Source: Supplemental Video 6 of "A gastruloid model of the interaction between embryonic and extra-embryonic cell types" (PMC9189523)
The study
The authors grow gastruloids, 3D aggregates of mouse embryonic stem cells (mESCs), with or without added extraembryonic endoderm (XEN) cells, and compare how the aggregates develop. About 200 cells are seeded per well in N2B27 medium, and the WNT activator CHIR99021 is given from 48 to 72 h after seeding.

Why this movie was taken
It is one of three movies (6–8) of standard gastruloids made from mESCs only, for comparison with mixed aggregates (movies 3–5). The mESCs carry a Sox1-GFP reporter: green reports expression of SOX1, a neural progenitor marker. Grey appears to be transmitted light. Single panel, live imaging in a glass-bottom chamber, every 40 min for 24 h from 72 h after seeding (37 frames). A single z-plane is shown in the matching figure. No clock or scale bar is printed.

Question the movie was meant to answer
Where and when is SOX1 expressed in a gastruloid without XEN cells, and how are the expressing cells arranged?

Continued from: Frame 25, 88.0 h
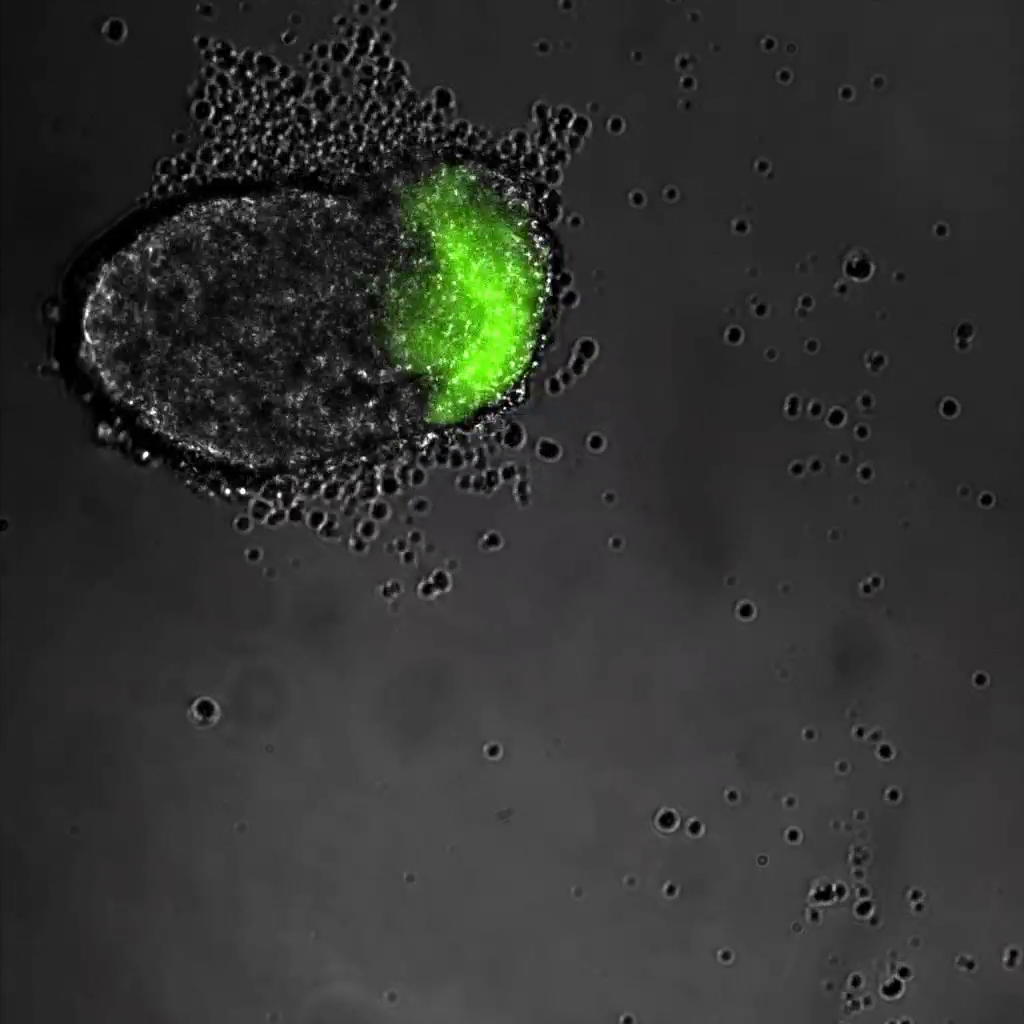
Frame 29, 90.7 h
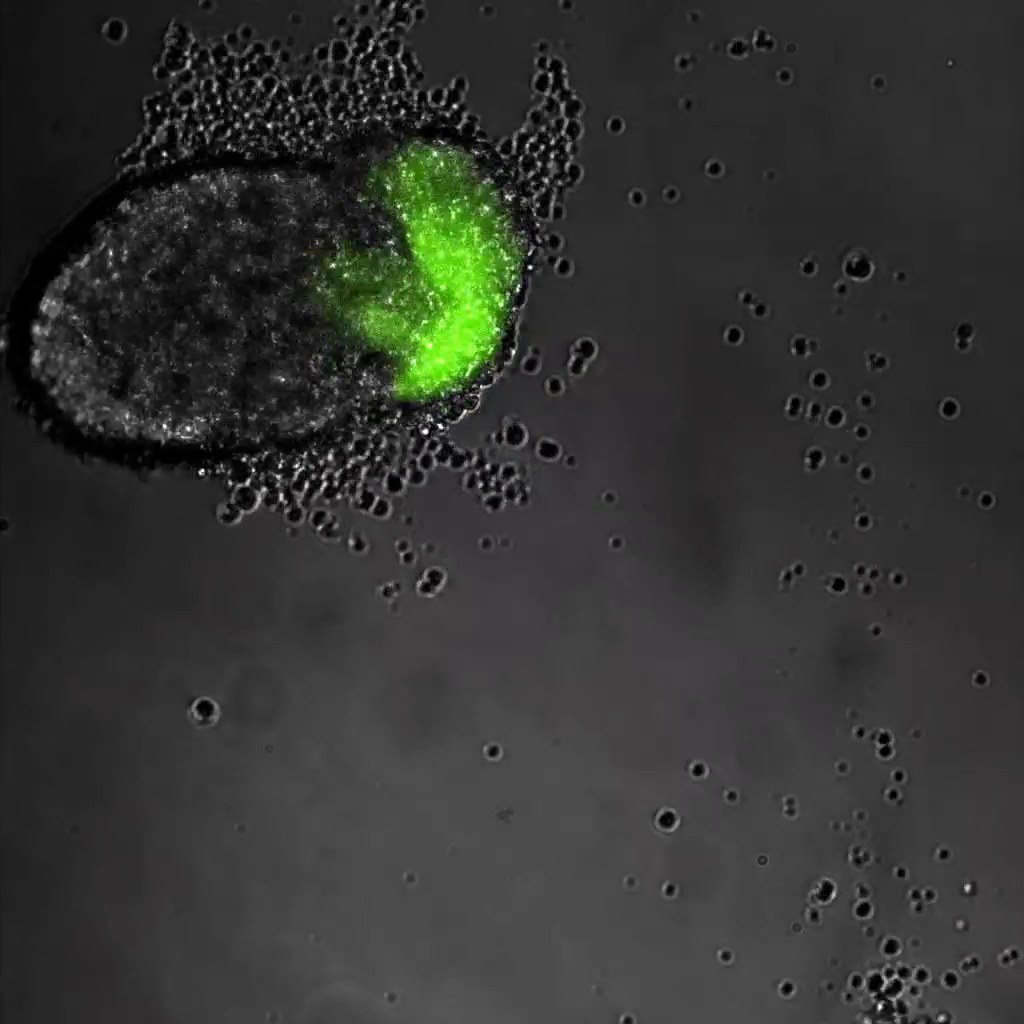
The gastruloid extends a tongue of weaker Sox1-GFP into SOX1-negative tissue, while the strongest expression stays in the outer arc. Even allowing for the whole body's shift, the faint leading edge of the tongue gains about 8% of the body length, from 88.7 h onward; its better-labelled part gains less. Almost unlabelled tissue now separates it from the arc's arms, more deeply on one side, so this is not a uniform front of induction. The tongue could be weakly expressing progenitors moving inward, cells newly switching SOX1 on, or SOX1-negative tissue bulging in beside it. Its gradual growth makes a passing view less likely than before, though the body still turns slightly and a changed section remains possible. The compact domain described early on is thus becoming lobed, with no lumen evident.

The body lengthens another 5% or so without widening. Since 83.3 h it has gained about 15% in length at nearly constant width, which amounts to modest axial elongation. In other gastruloids elongation is compatible with convergent extension driven by cell crawling and differential adhesion (PMC10866519); single cells cannot be followed here. Loose cells without evident reporter pack more densely around both flanks; the advancing body probably pushes some outward at the SOX1 shoulder, while shedding may add others.

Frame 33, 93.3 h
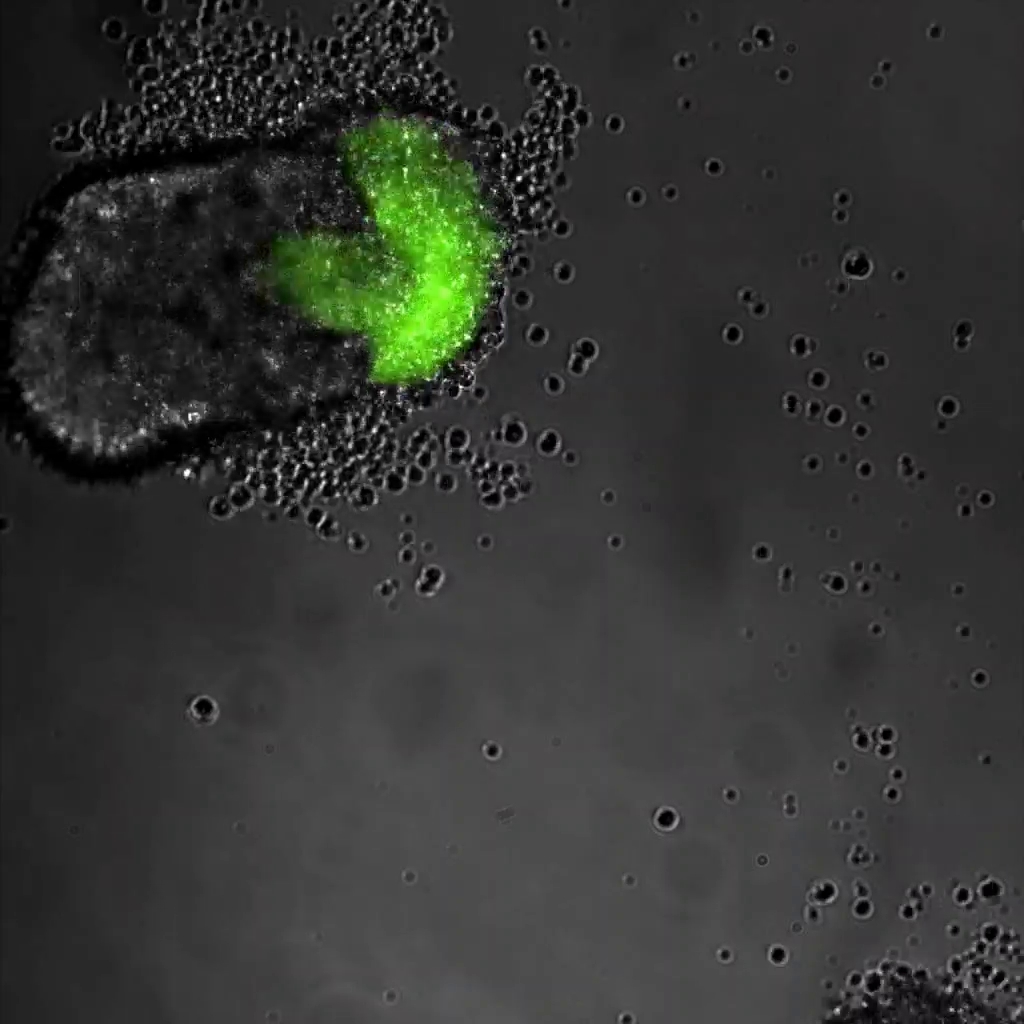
The gastruloid builds its weak Sox1-GFP extension into a distinct finger within SOX1-negative tissue, joined to the bright outer arc at its base. Relative to the moving body, the tip advances about as far as in the previous interval, mostly by 92.7 h. From about 92.0 h the far part of the finger becomes slightly brighter than its base, while the clefts beside it stay nearly unlabelled. A signal that rises again away from the arc does not fit simple diffusion of an inducer from the arc; it fits a cohesive strand of progenitors moving or folding inward, or local SOX1 activation in the finger itself. SOX1-negative tissue pressing into the clefts could also sculpt it. Its persistence makes a fleeting view unlikely, though tissue rising into the imaged plane could brighten the far part. No lumen is visible.

The SOX1-negative end becomes broader and blunter. This does not argue against elongation, since a companion gastruloid of the same kind elongates with a broad, rounded SOX1-negative end; here that end now reaches the field edge, so length and end shape are unreliable.

At 91.3 h, part of a second aggregate enters the field carrying Sox1-GFP, so expression is not unique to this gastruloid; too little shows to compare its pattern.

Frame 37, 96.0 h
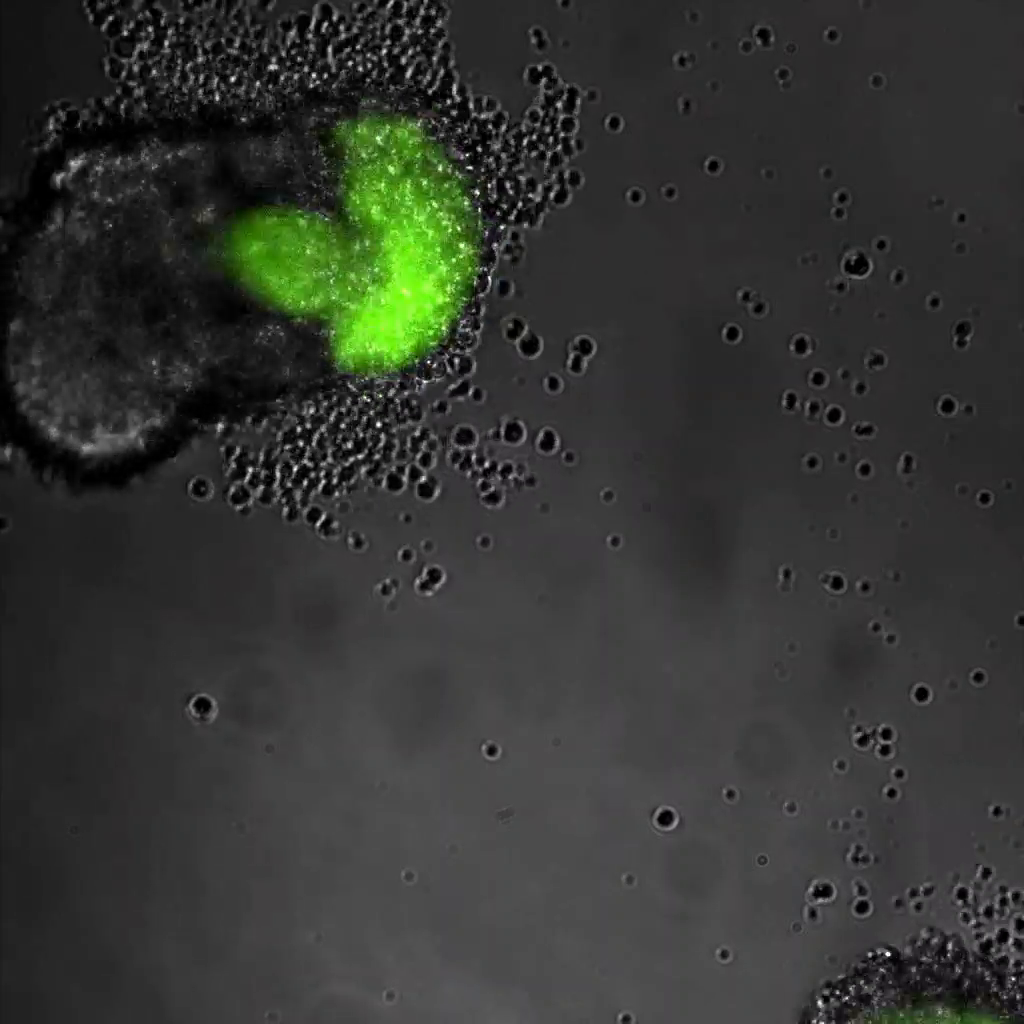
The gastruloid strengthens SOX1 expression in the finger and gives it a more distinct shape. Sox1-GFP there nearly doubles in brightness while the arc stays level, so a change in illumination is not the cause; the tip gains only about 5% of body length relative to the arc, and by 96.0 h the finger is an oval mass joined to the arc by a dimmer neck. Brightening with little advance suggests its cells are accumulating reporter, or packing into a thicker cohesive mass; its smooth, blurred tip means tissue drifting into the imaged plane could contribute. Weaker signal at the neck fits a condensing or independently activated progenitor group better than an inducing signal fading from the arc. No lumen is visible.

The SOX1-negative lobe bulges on one flank, where a notch forms behind it from about 94.7 h, perhaps through local growth or tension, or rolling.

Over 24 h, then, SOX1 stays mostly at one pole and reorganises from a compact cap into an arc plus an internal mass, while the SOX1-negative tissue grows and the body elongates modestly, at least up to 90.7 h. The neighbouring aggregate again shows Sox1-GFP at the field edge, so its arrangement remains unknown.

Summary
This gastruloid sorts or patterns mouse stem cells into a SOX1-expressing pole and a larger SOX1-negative lobe without XEN cells. N2B27 permits neural differentiation; in other gastruloids, the CHIR pulse promotes mesodermal fates. Sox1-GFP already marks a compact cap at 72.0 h, so the polarity arose before filming. The cap keeps its area and stays at its pole while the body rocks and turns (75.3–83.3 h). A dimmer inner band persists from about 82.0 h, bulges inward by 88.0 h and grows into a tongue by 90.7 h. By 96.0 h it is an oval mass, nearly twice as bright as at 93.3 h and joined to the outer arc by a dimmer neck.

The body grows mainly in its SOX1-negative part and elongates modestly. From 72.0 to 90.7 h its outline lengthens by about 40% and widens by about 15%; the late part, 83.3–90.7 h, adds 15% in length at nearly constant width. Rolling could alter the view, but the trend is steady. Rounded cells without evident reporter accumulate around the aggregate throughout, probably by shedding.

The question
The movie answers partly. SOX1 is expressed at one pole from the first frame (72.0 h) to the last (96.0 h), so its onset is not captured. The expressing cells begin as a compact cap (72.0 h), appear crescent-like in some views (80.7 h), and end as an outer arc with an internal oval mass (90.7 and 96.0 h). No lumen or tube is evident, but one plane without membrane or polarity markers cannot exclude epithelial organisation. GFP persistence blurs the timing of SOX1 loss, and rolling limits the three-dimensional reading. The two companion movies of mESC-only gastruloids also begin with a SOX1 cap at one end, so the polar start is reproducible; the later arrangement is not, as one keeps a polar patch and elongates more strongly, while the other gains a second, dimmer SOX1 domain.

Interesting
1. The SOX1 tissue gains an internal finger that becomes an oval mass (88.0–96.0 h). Progenitors could be moving or folding inward, or SOX1 could be switching on locally; drift through the plane could exaggerate it. In a companion gastruloid a dim second domain appears apart from the first cap, which makes local activation plausible. I am moderately confident the structure is real, less so of its cause. Sparse nuclear labelling with z-stacks would separate these, and N-cadherin, ZO-1 and aPKC staining would test for epithelium.

2. SOX1 is strong and polarised by 72.0 h, when CHIR should just have ended. Other gastruloids can polarise T/Bra before CHIR, but their Sox1 is very low until 72 h (PMC11607688). Some cells may have escaped or responded weakly to WNT signalling, this line may commit early, or the aggregate may be older than stated. The polarity is clear; the explanation is a guess. Imaging Sox1-GFP with T/Bra and WNT reporters from 48 h would test it.

3. Rounded cells accumulate heavily around the aggregate, beside the second one, and in both companion movies. They could reflect selective elimination, poor adhesion, or stress from imaging. Accumulation is certain; death is not shown. Caspase-3 and viability dyes, with unilluminated controls, would distinguish these.

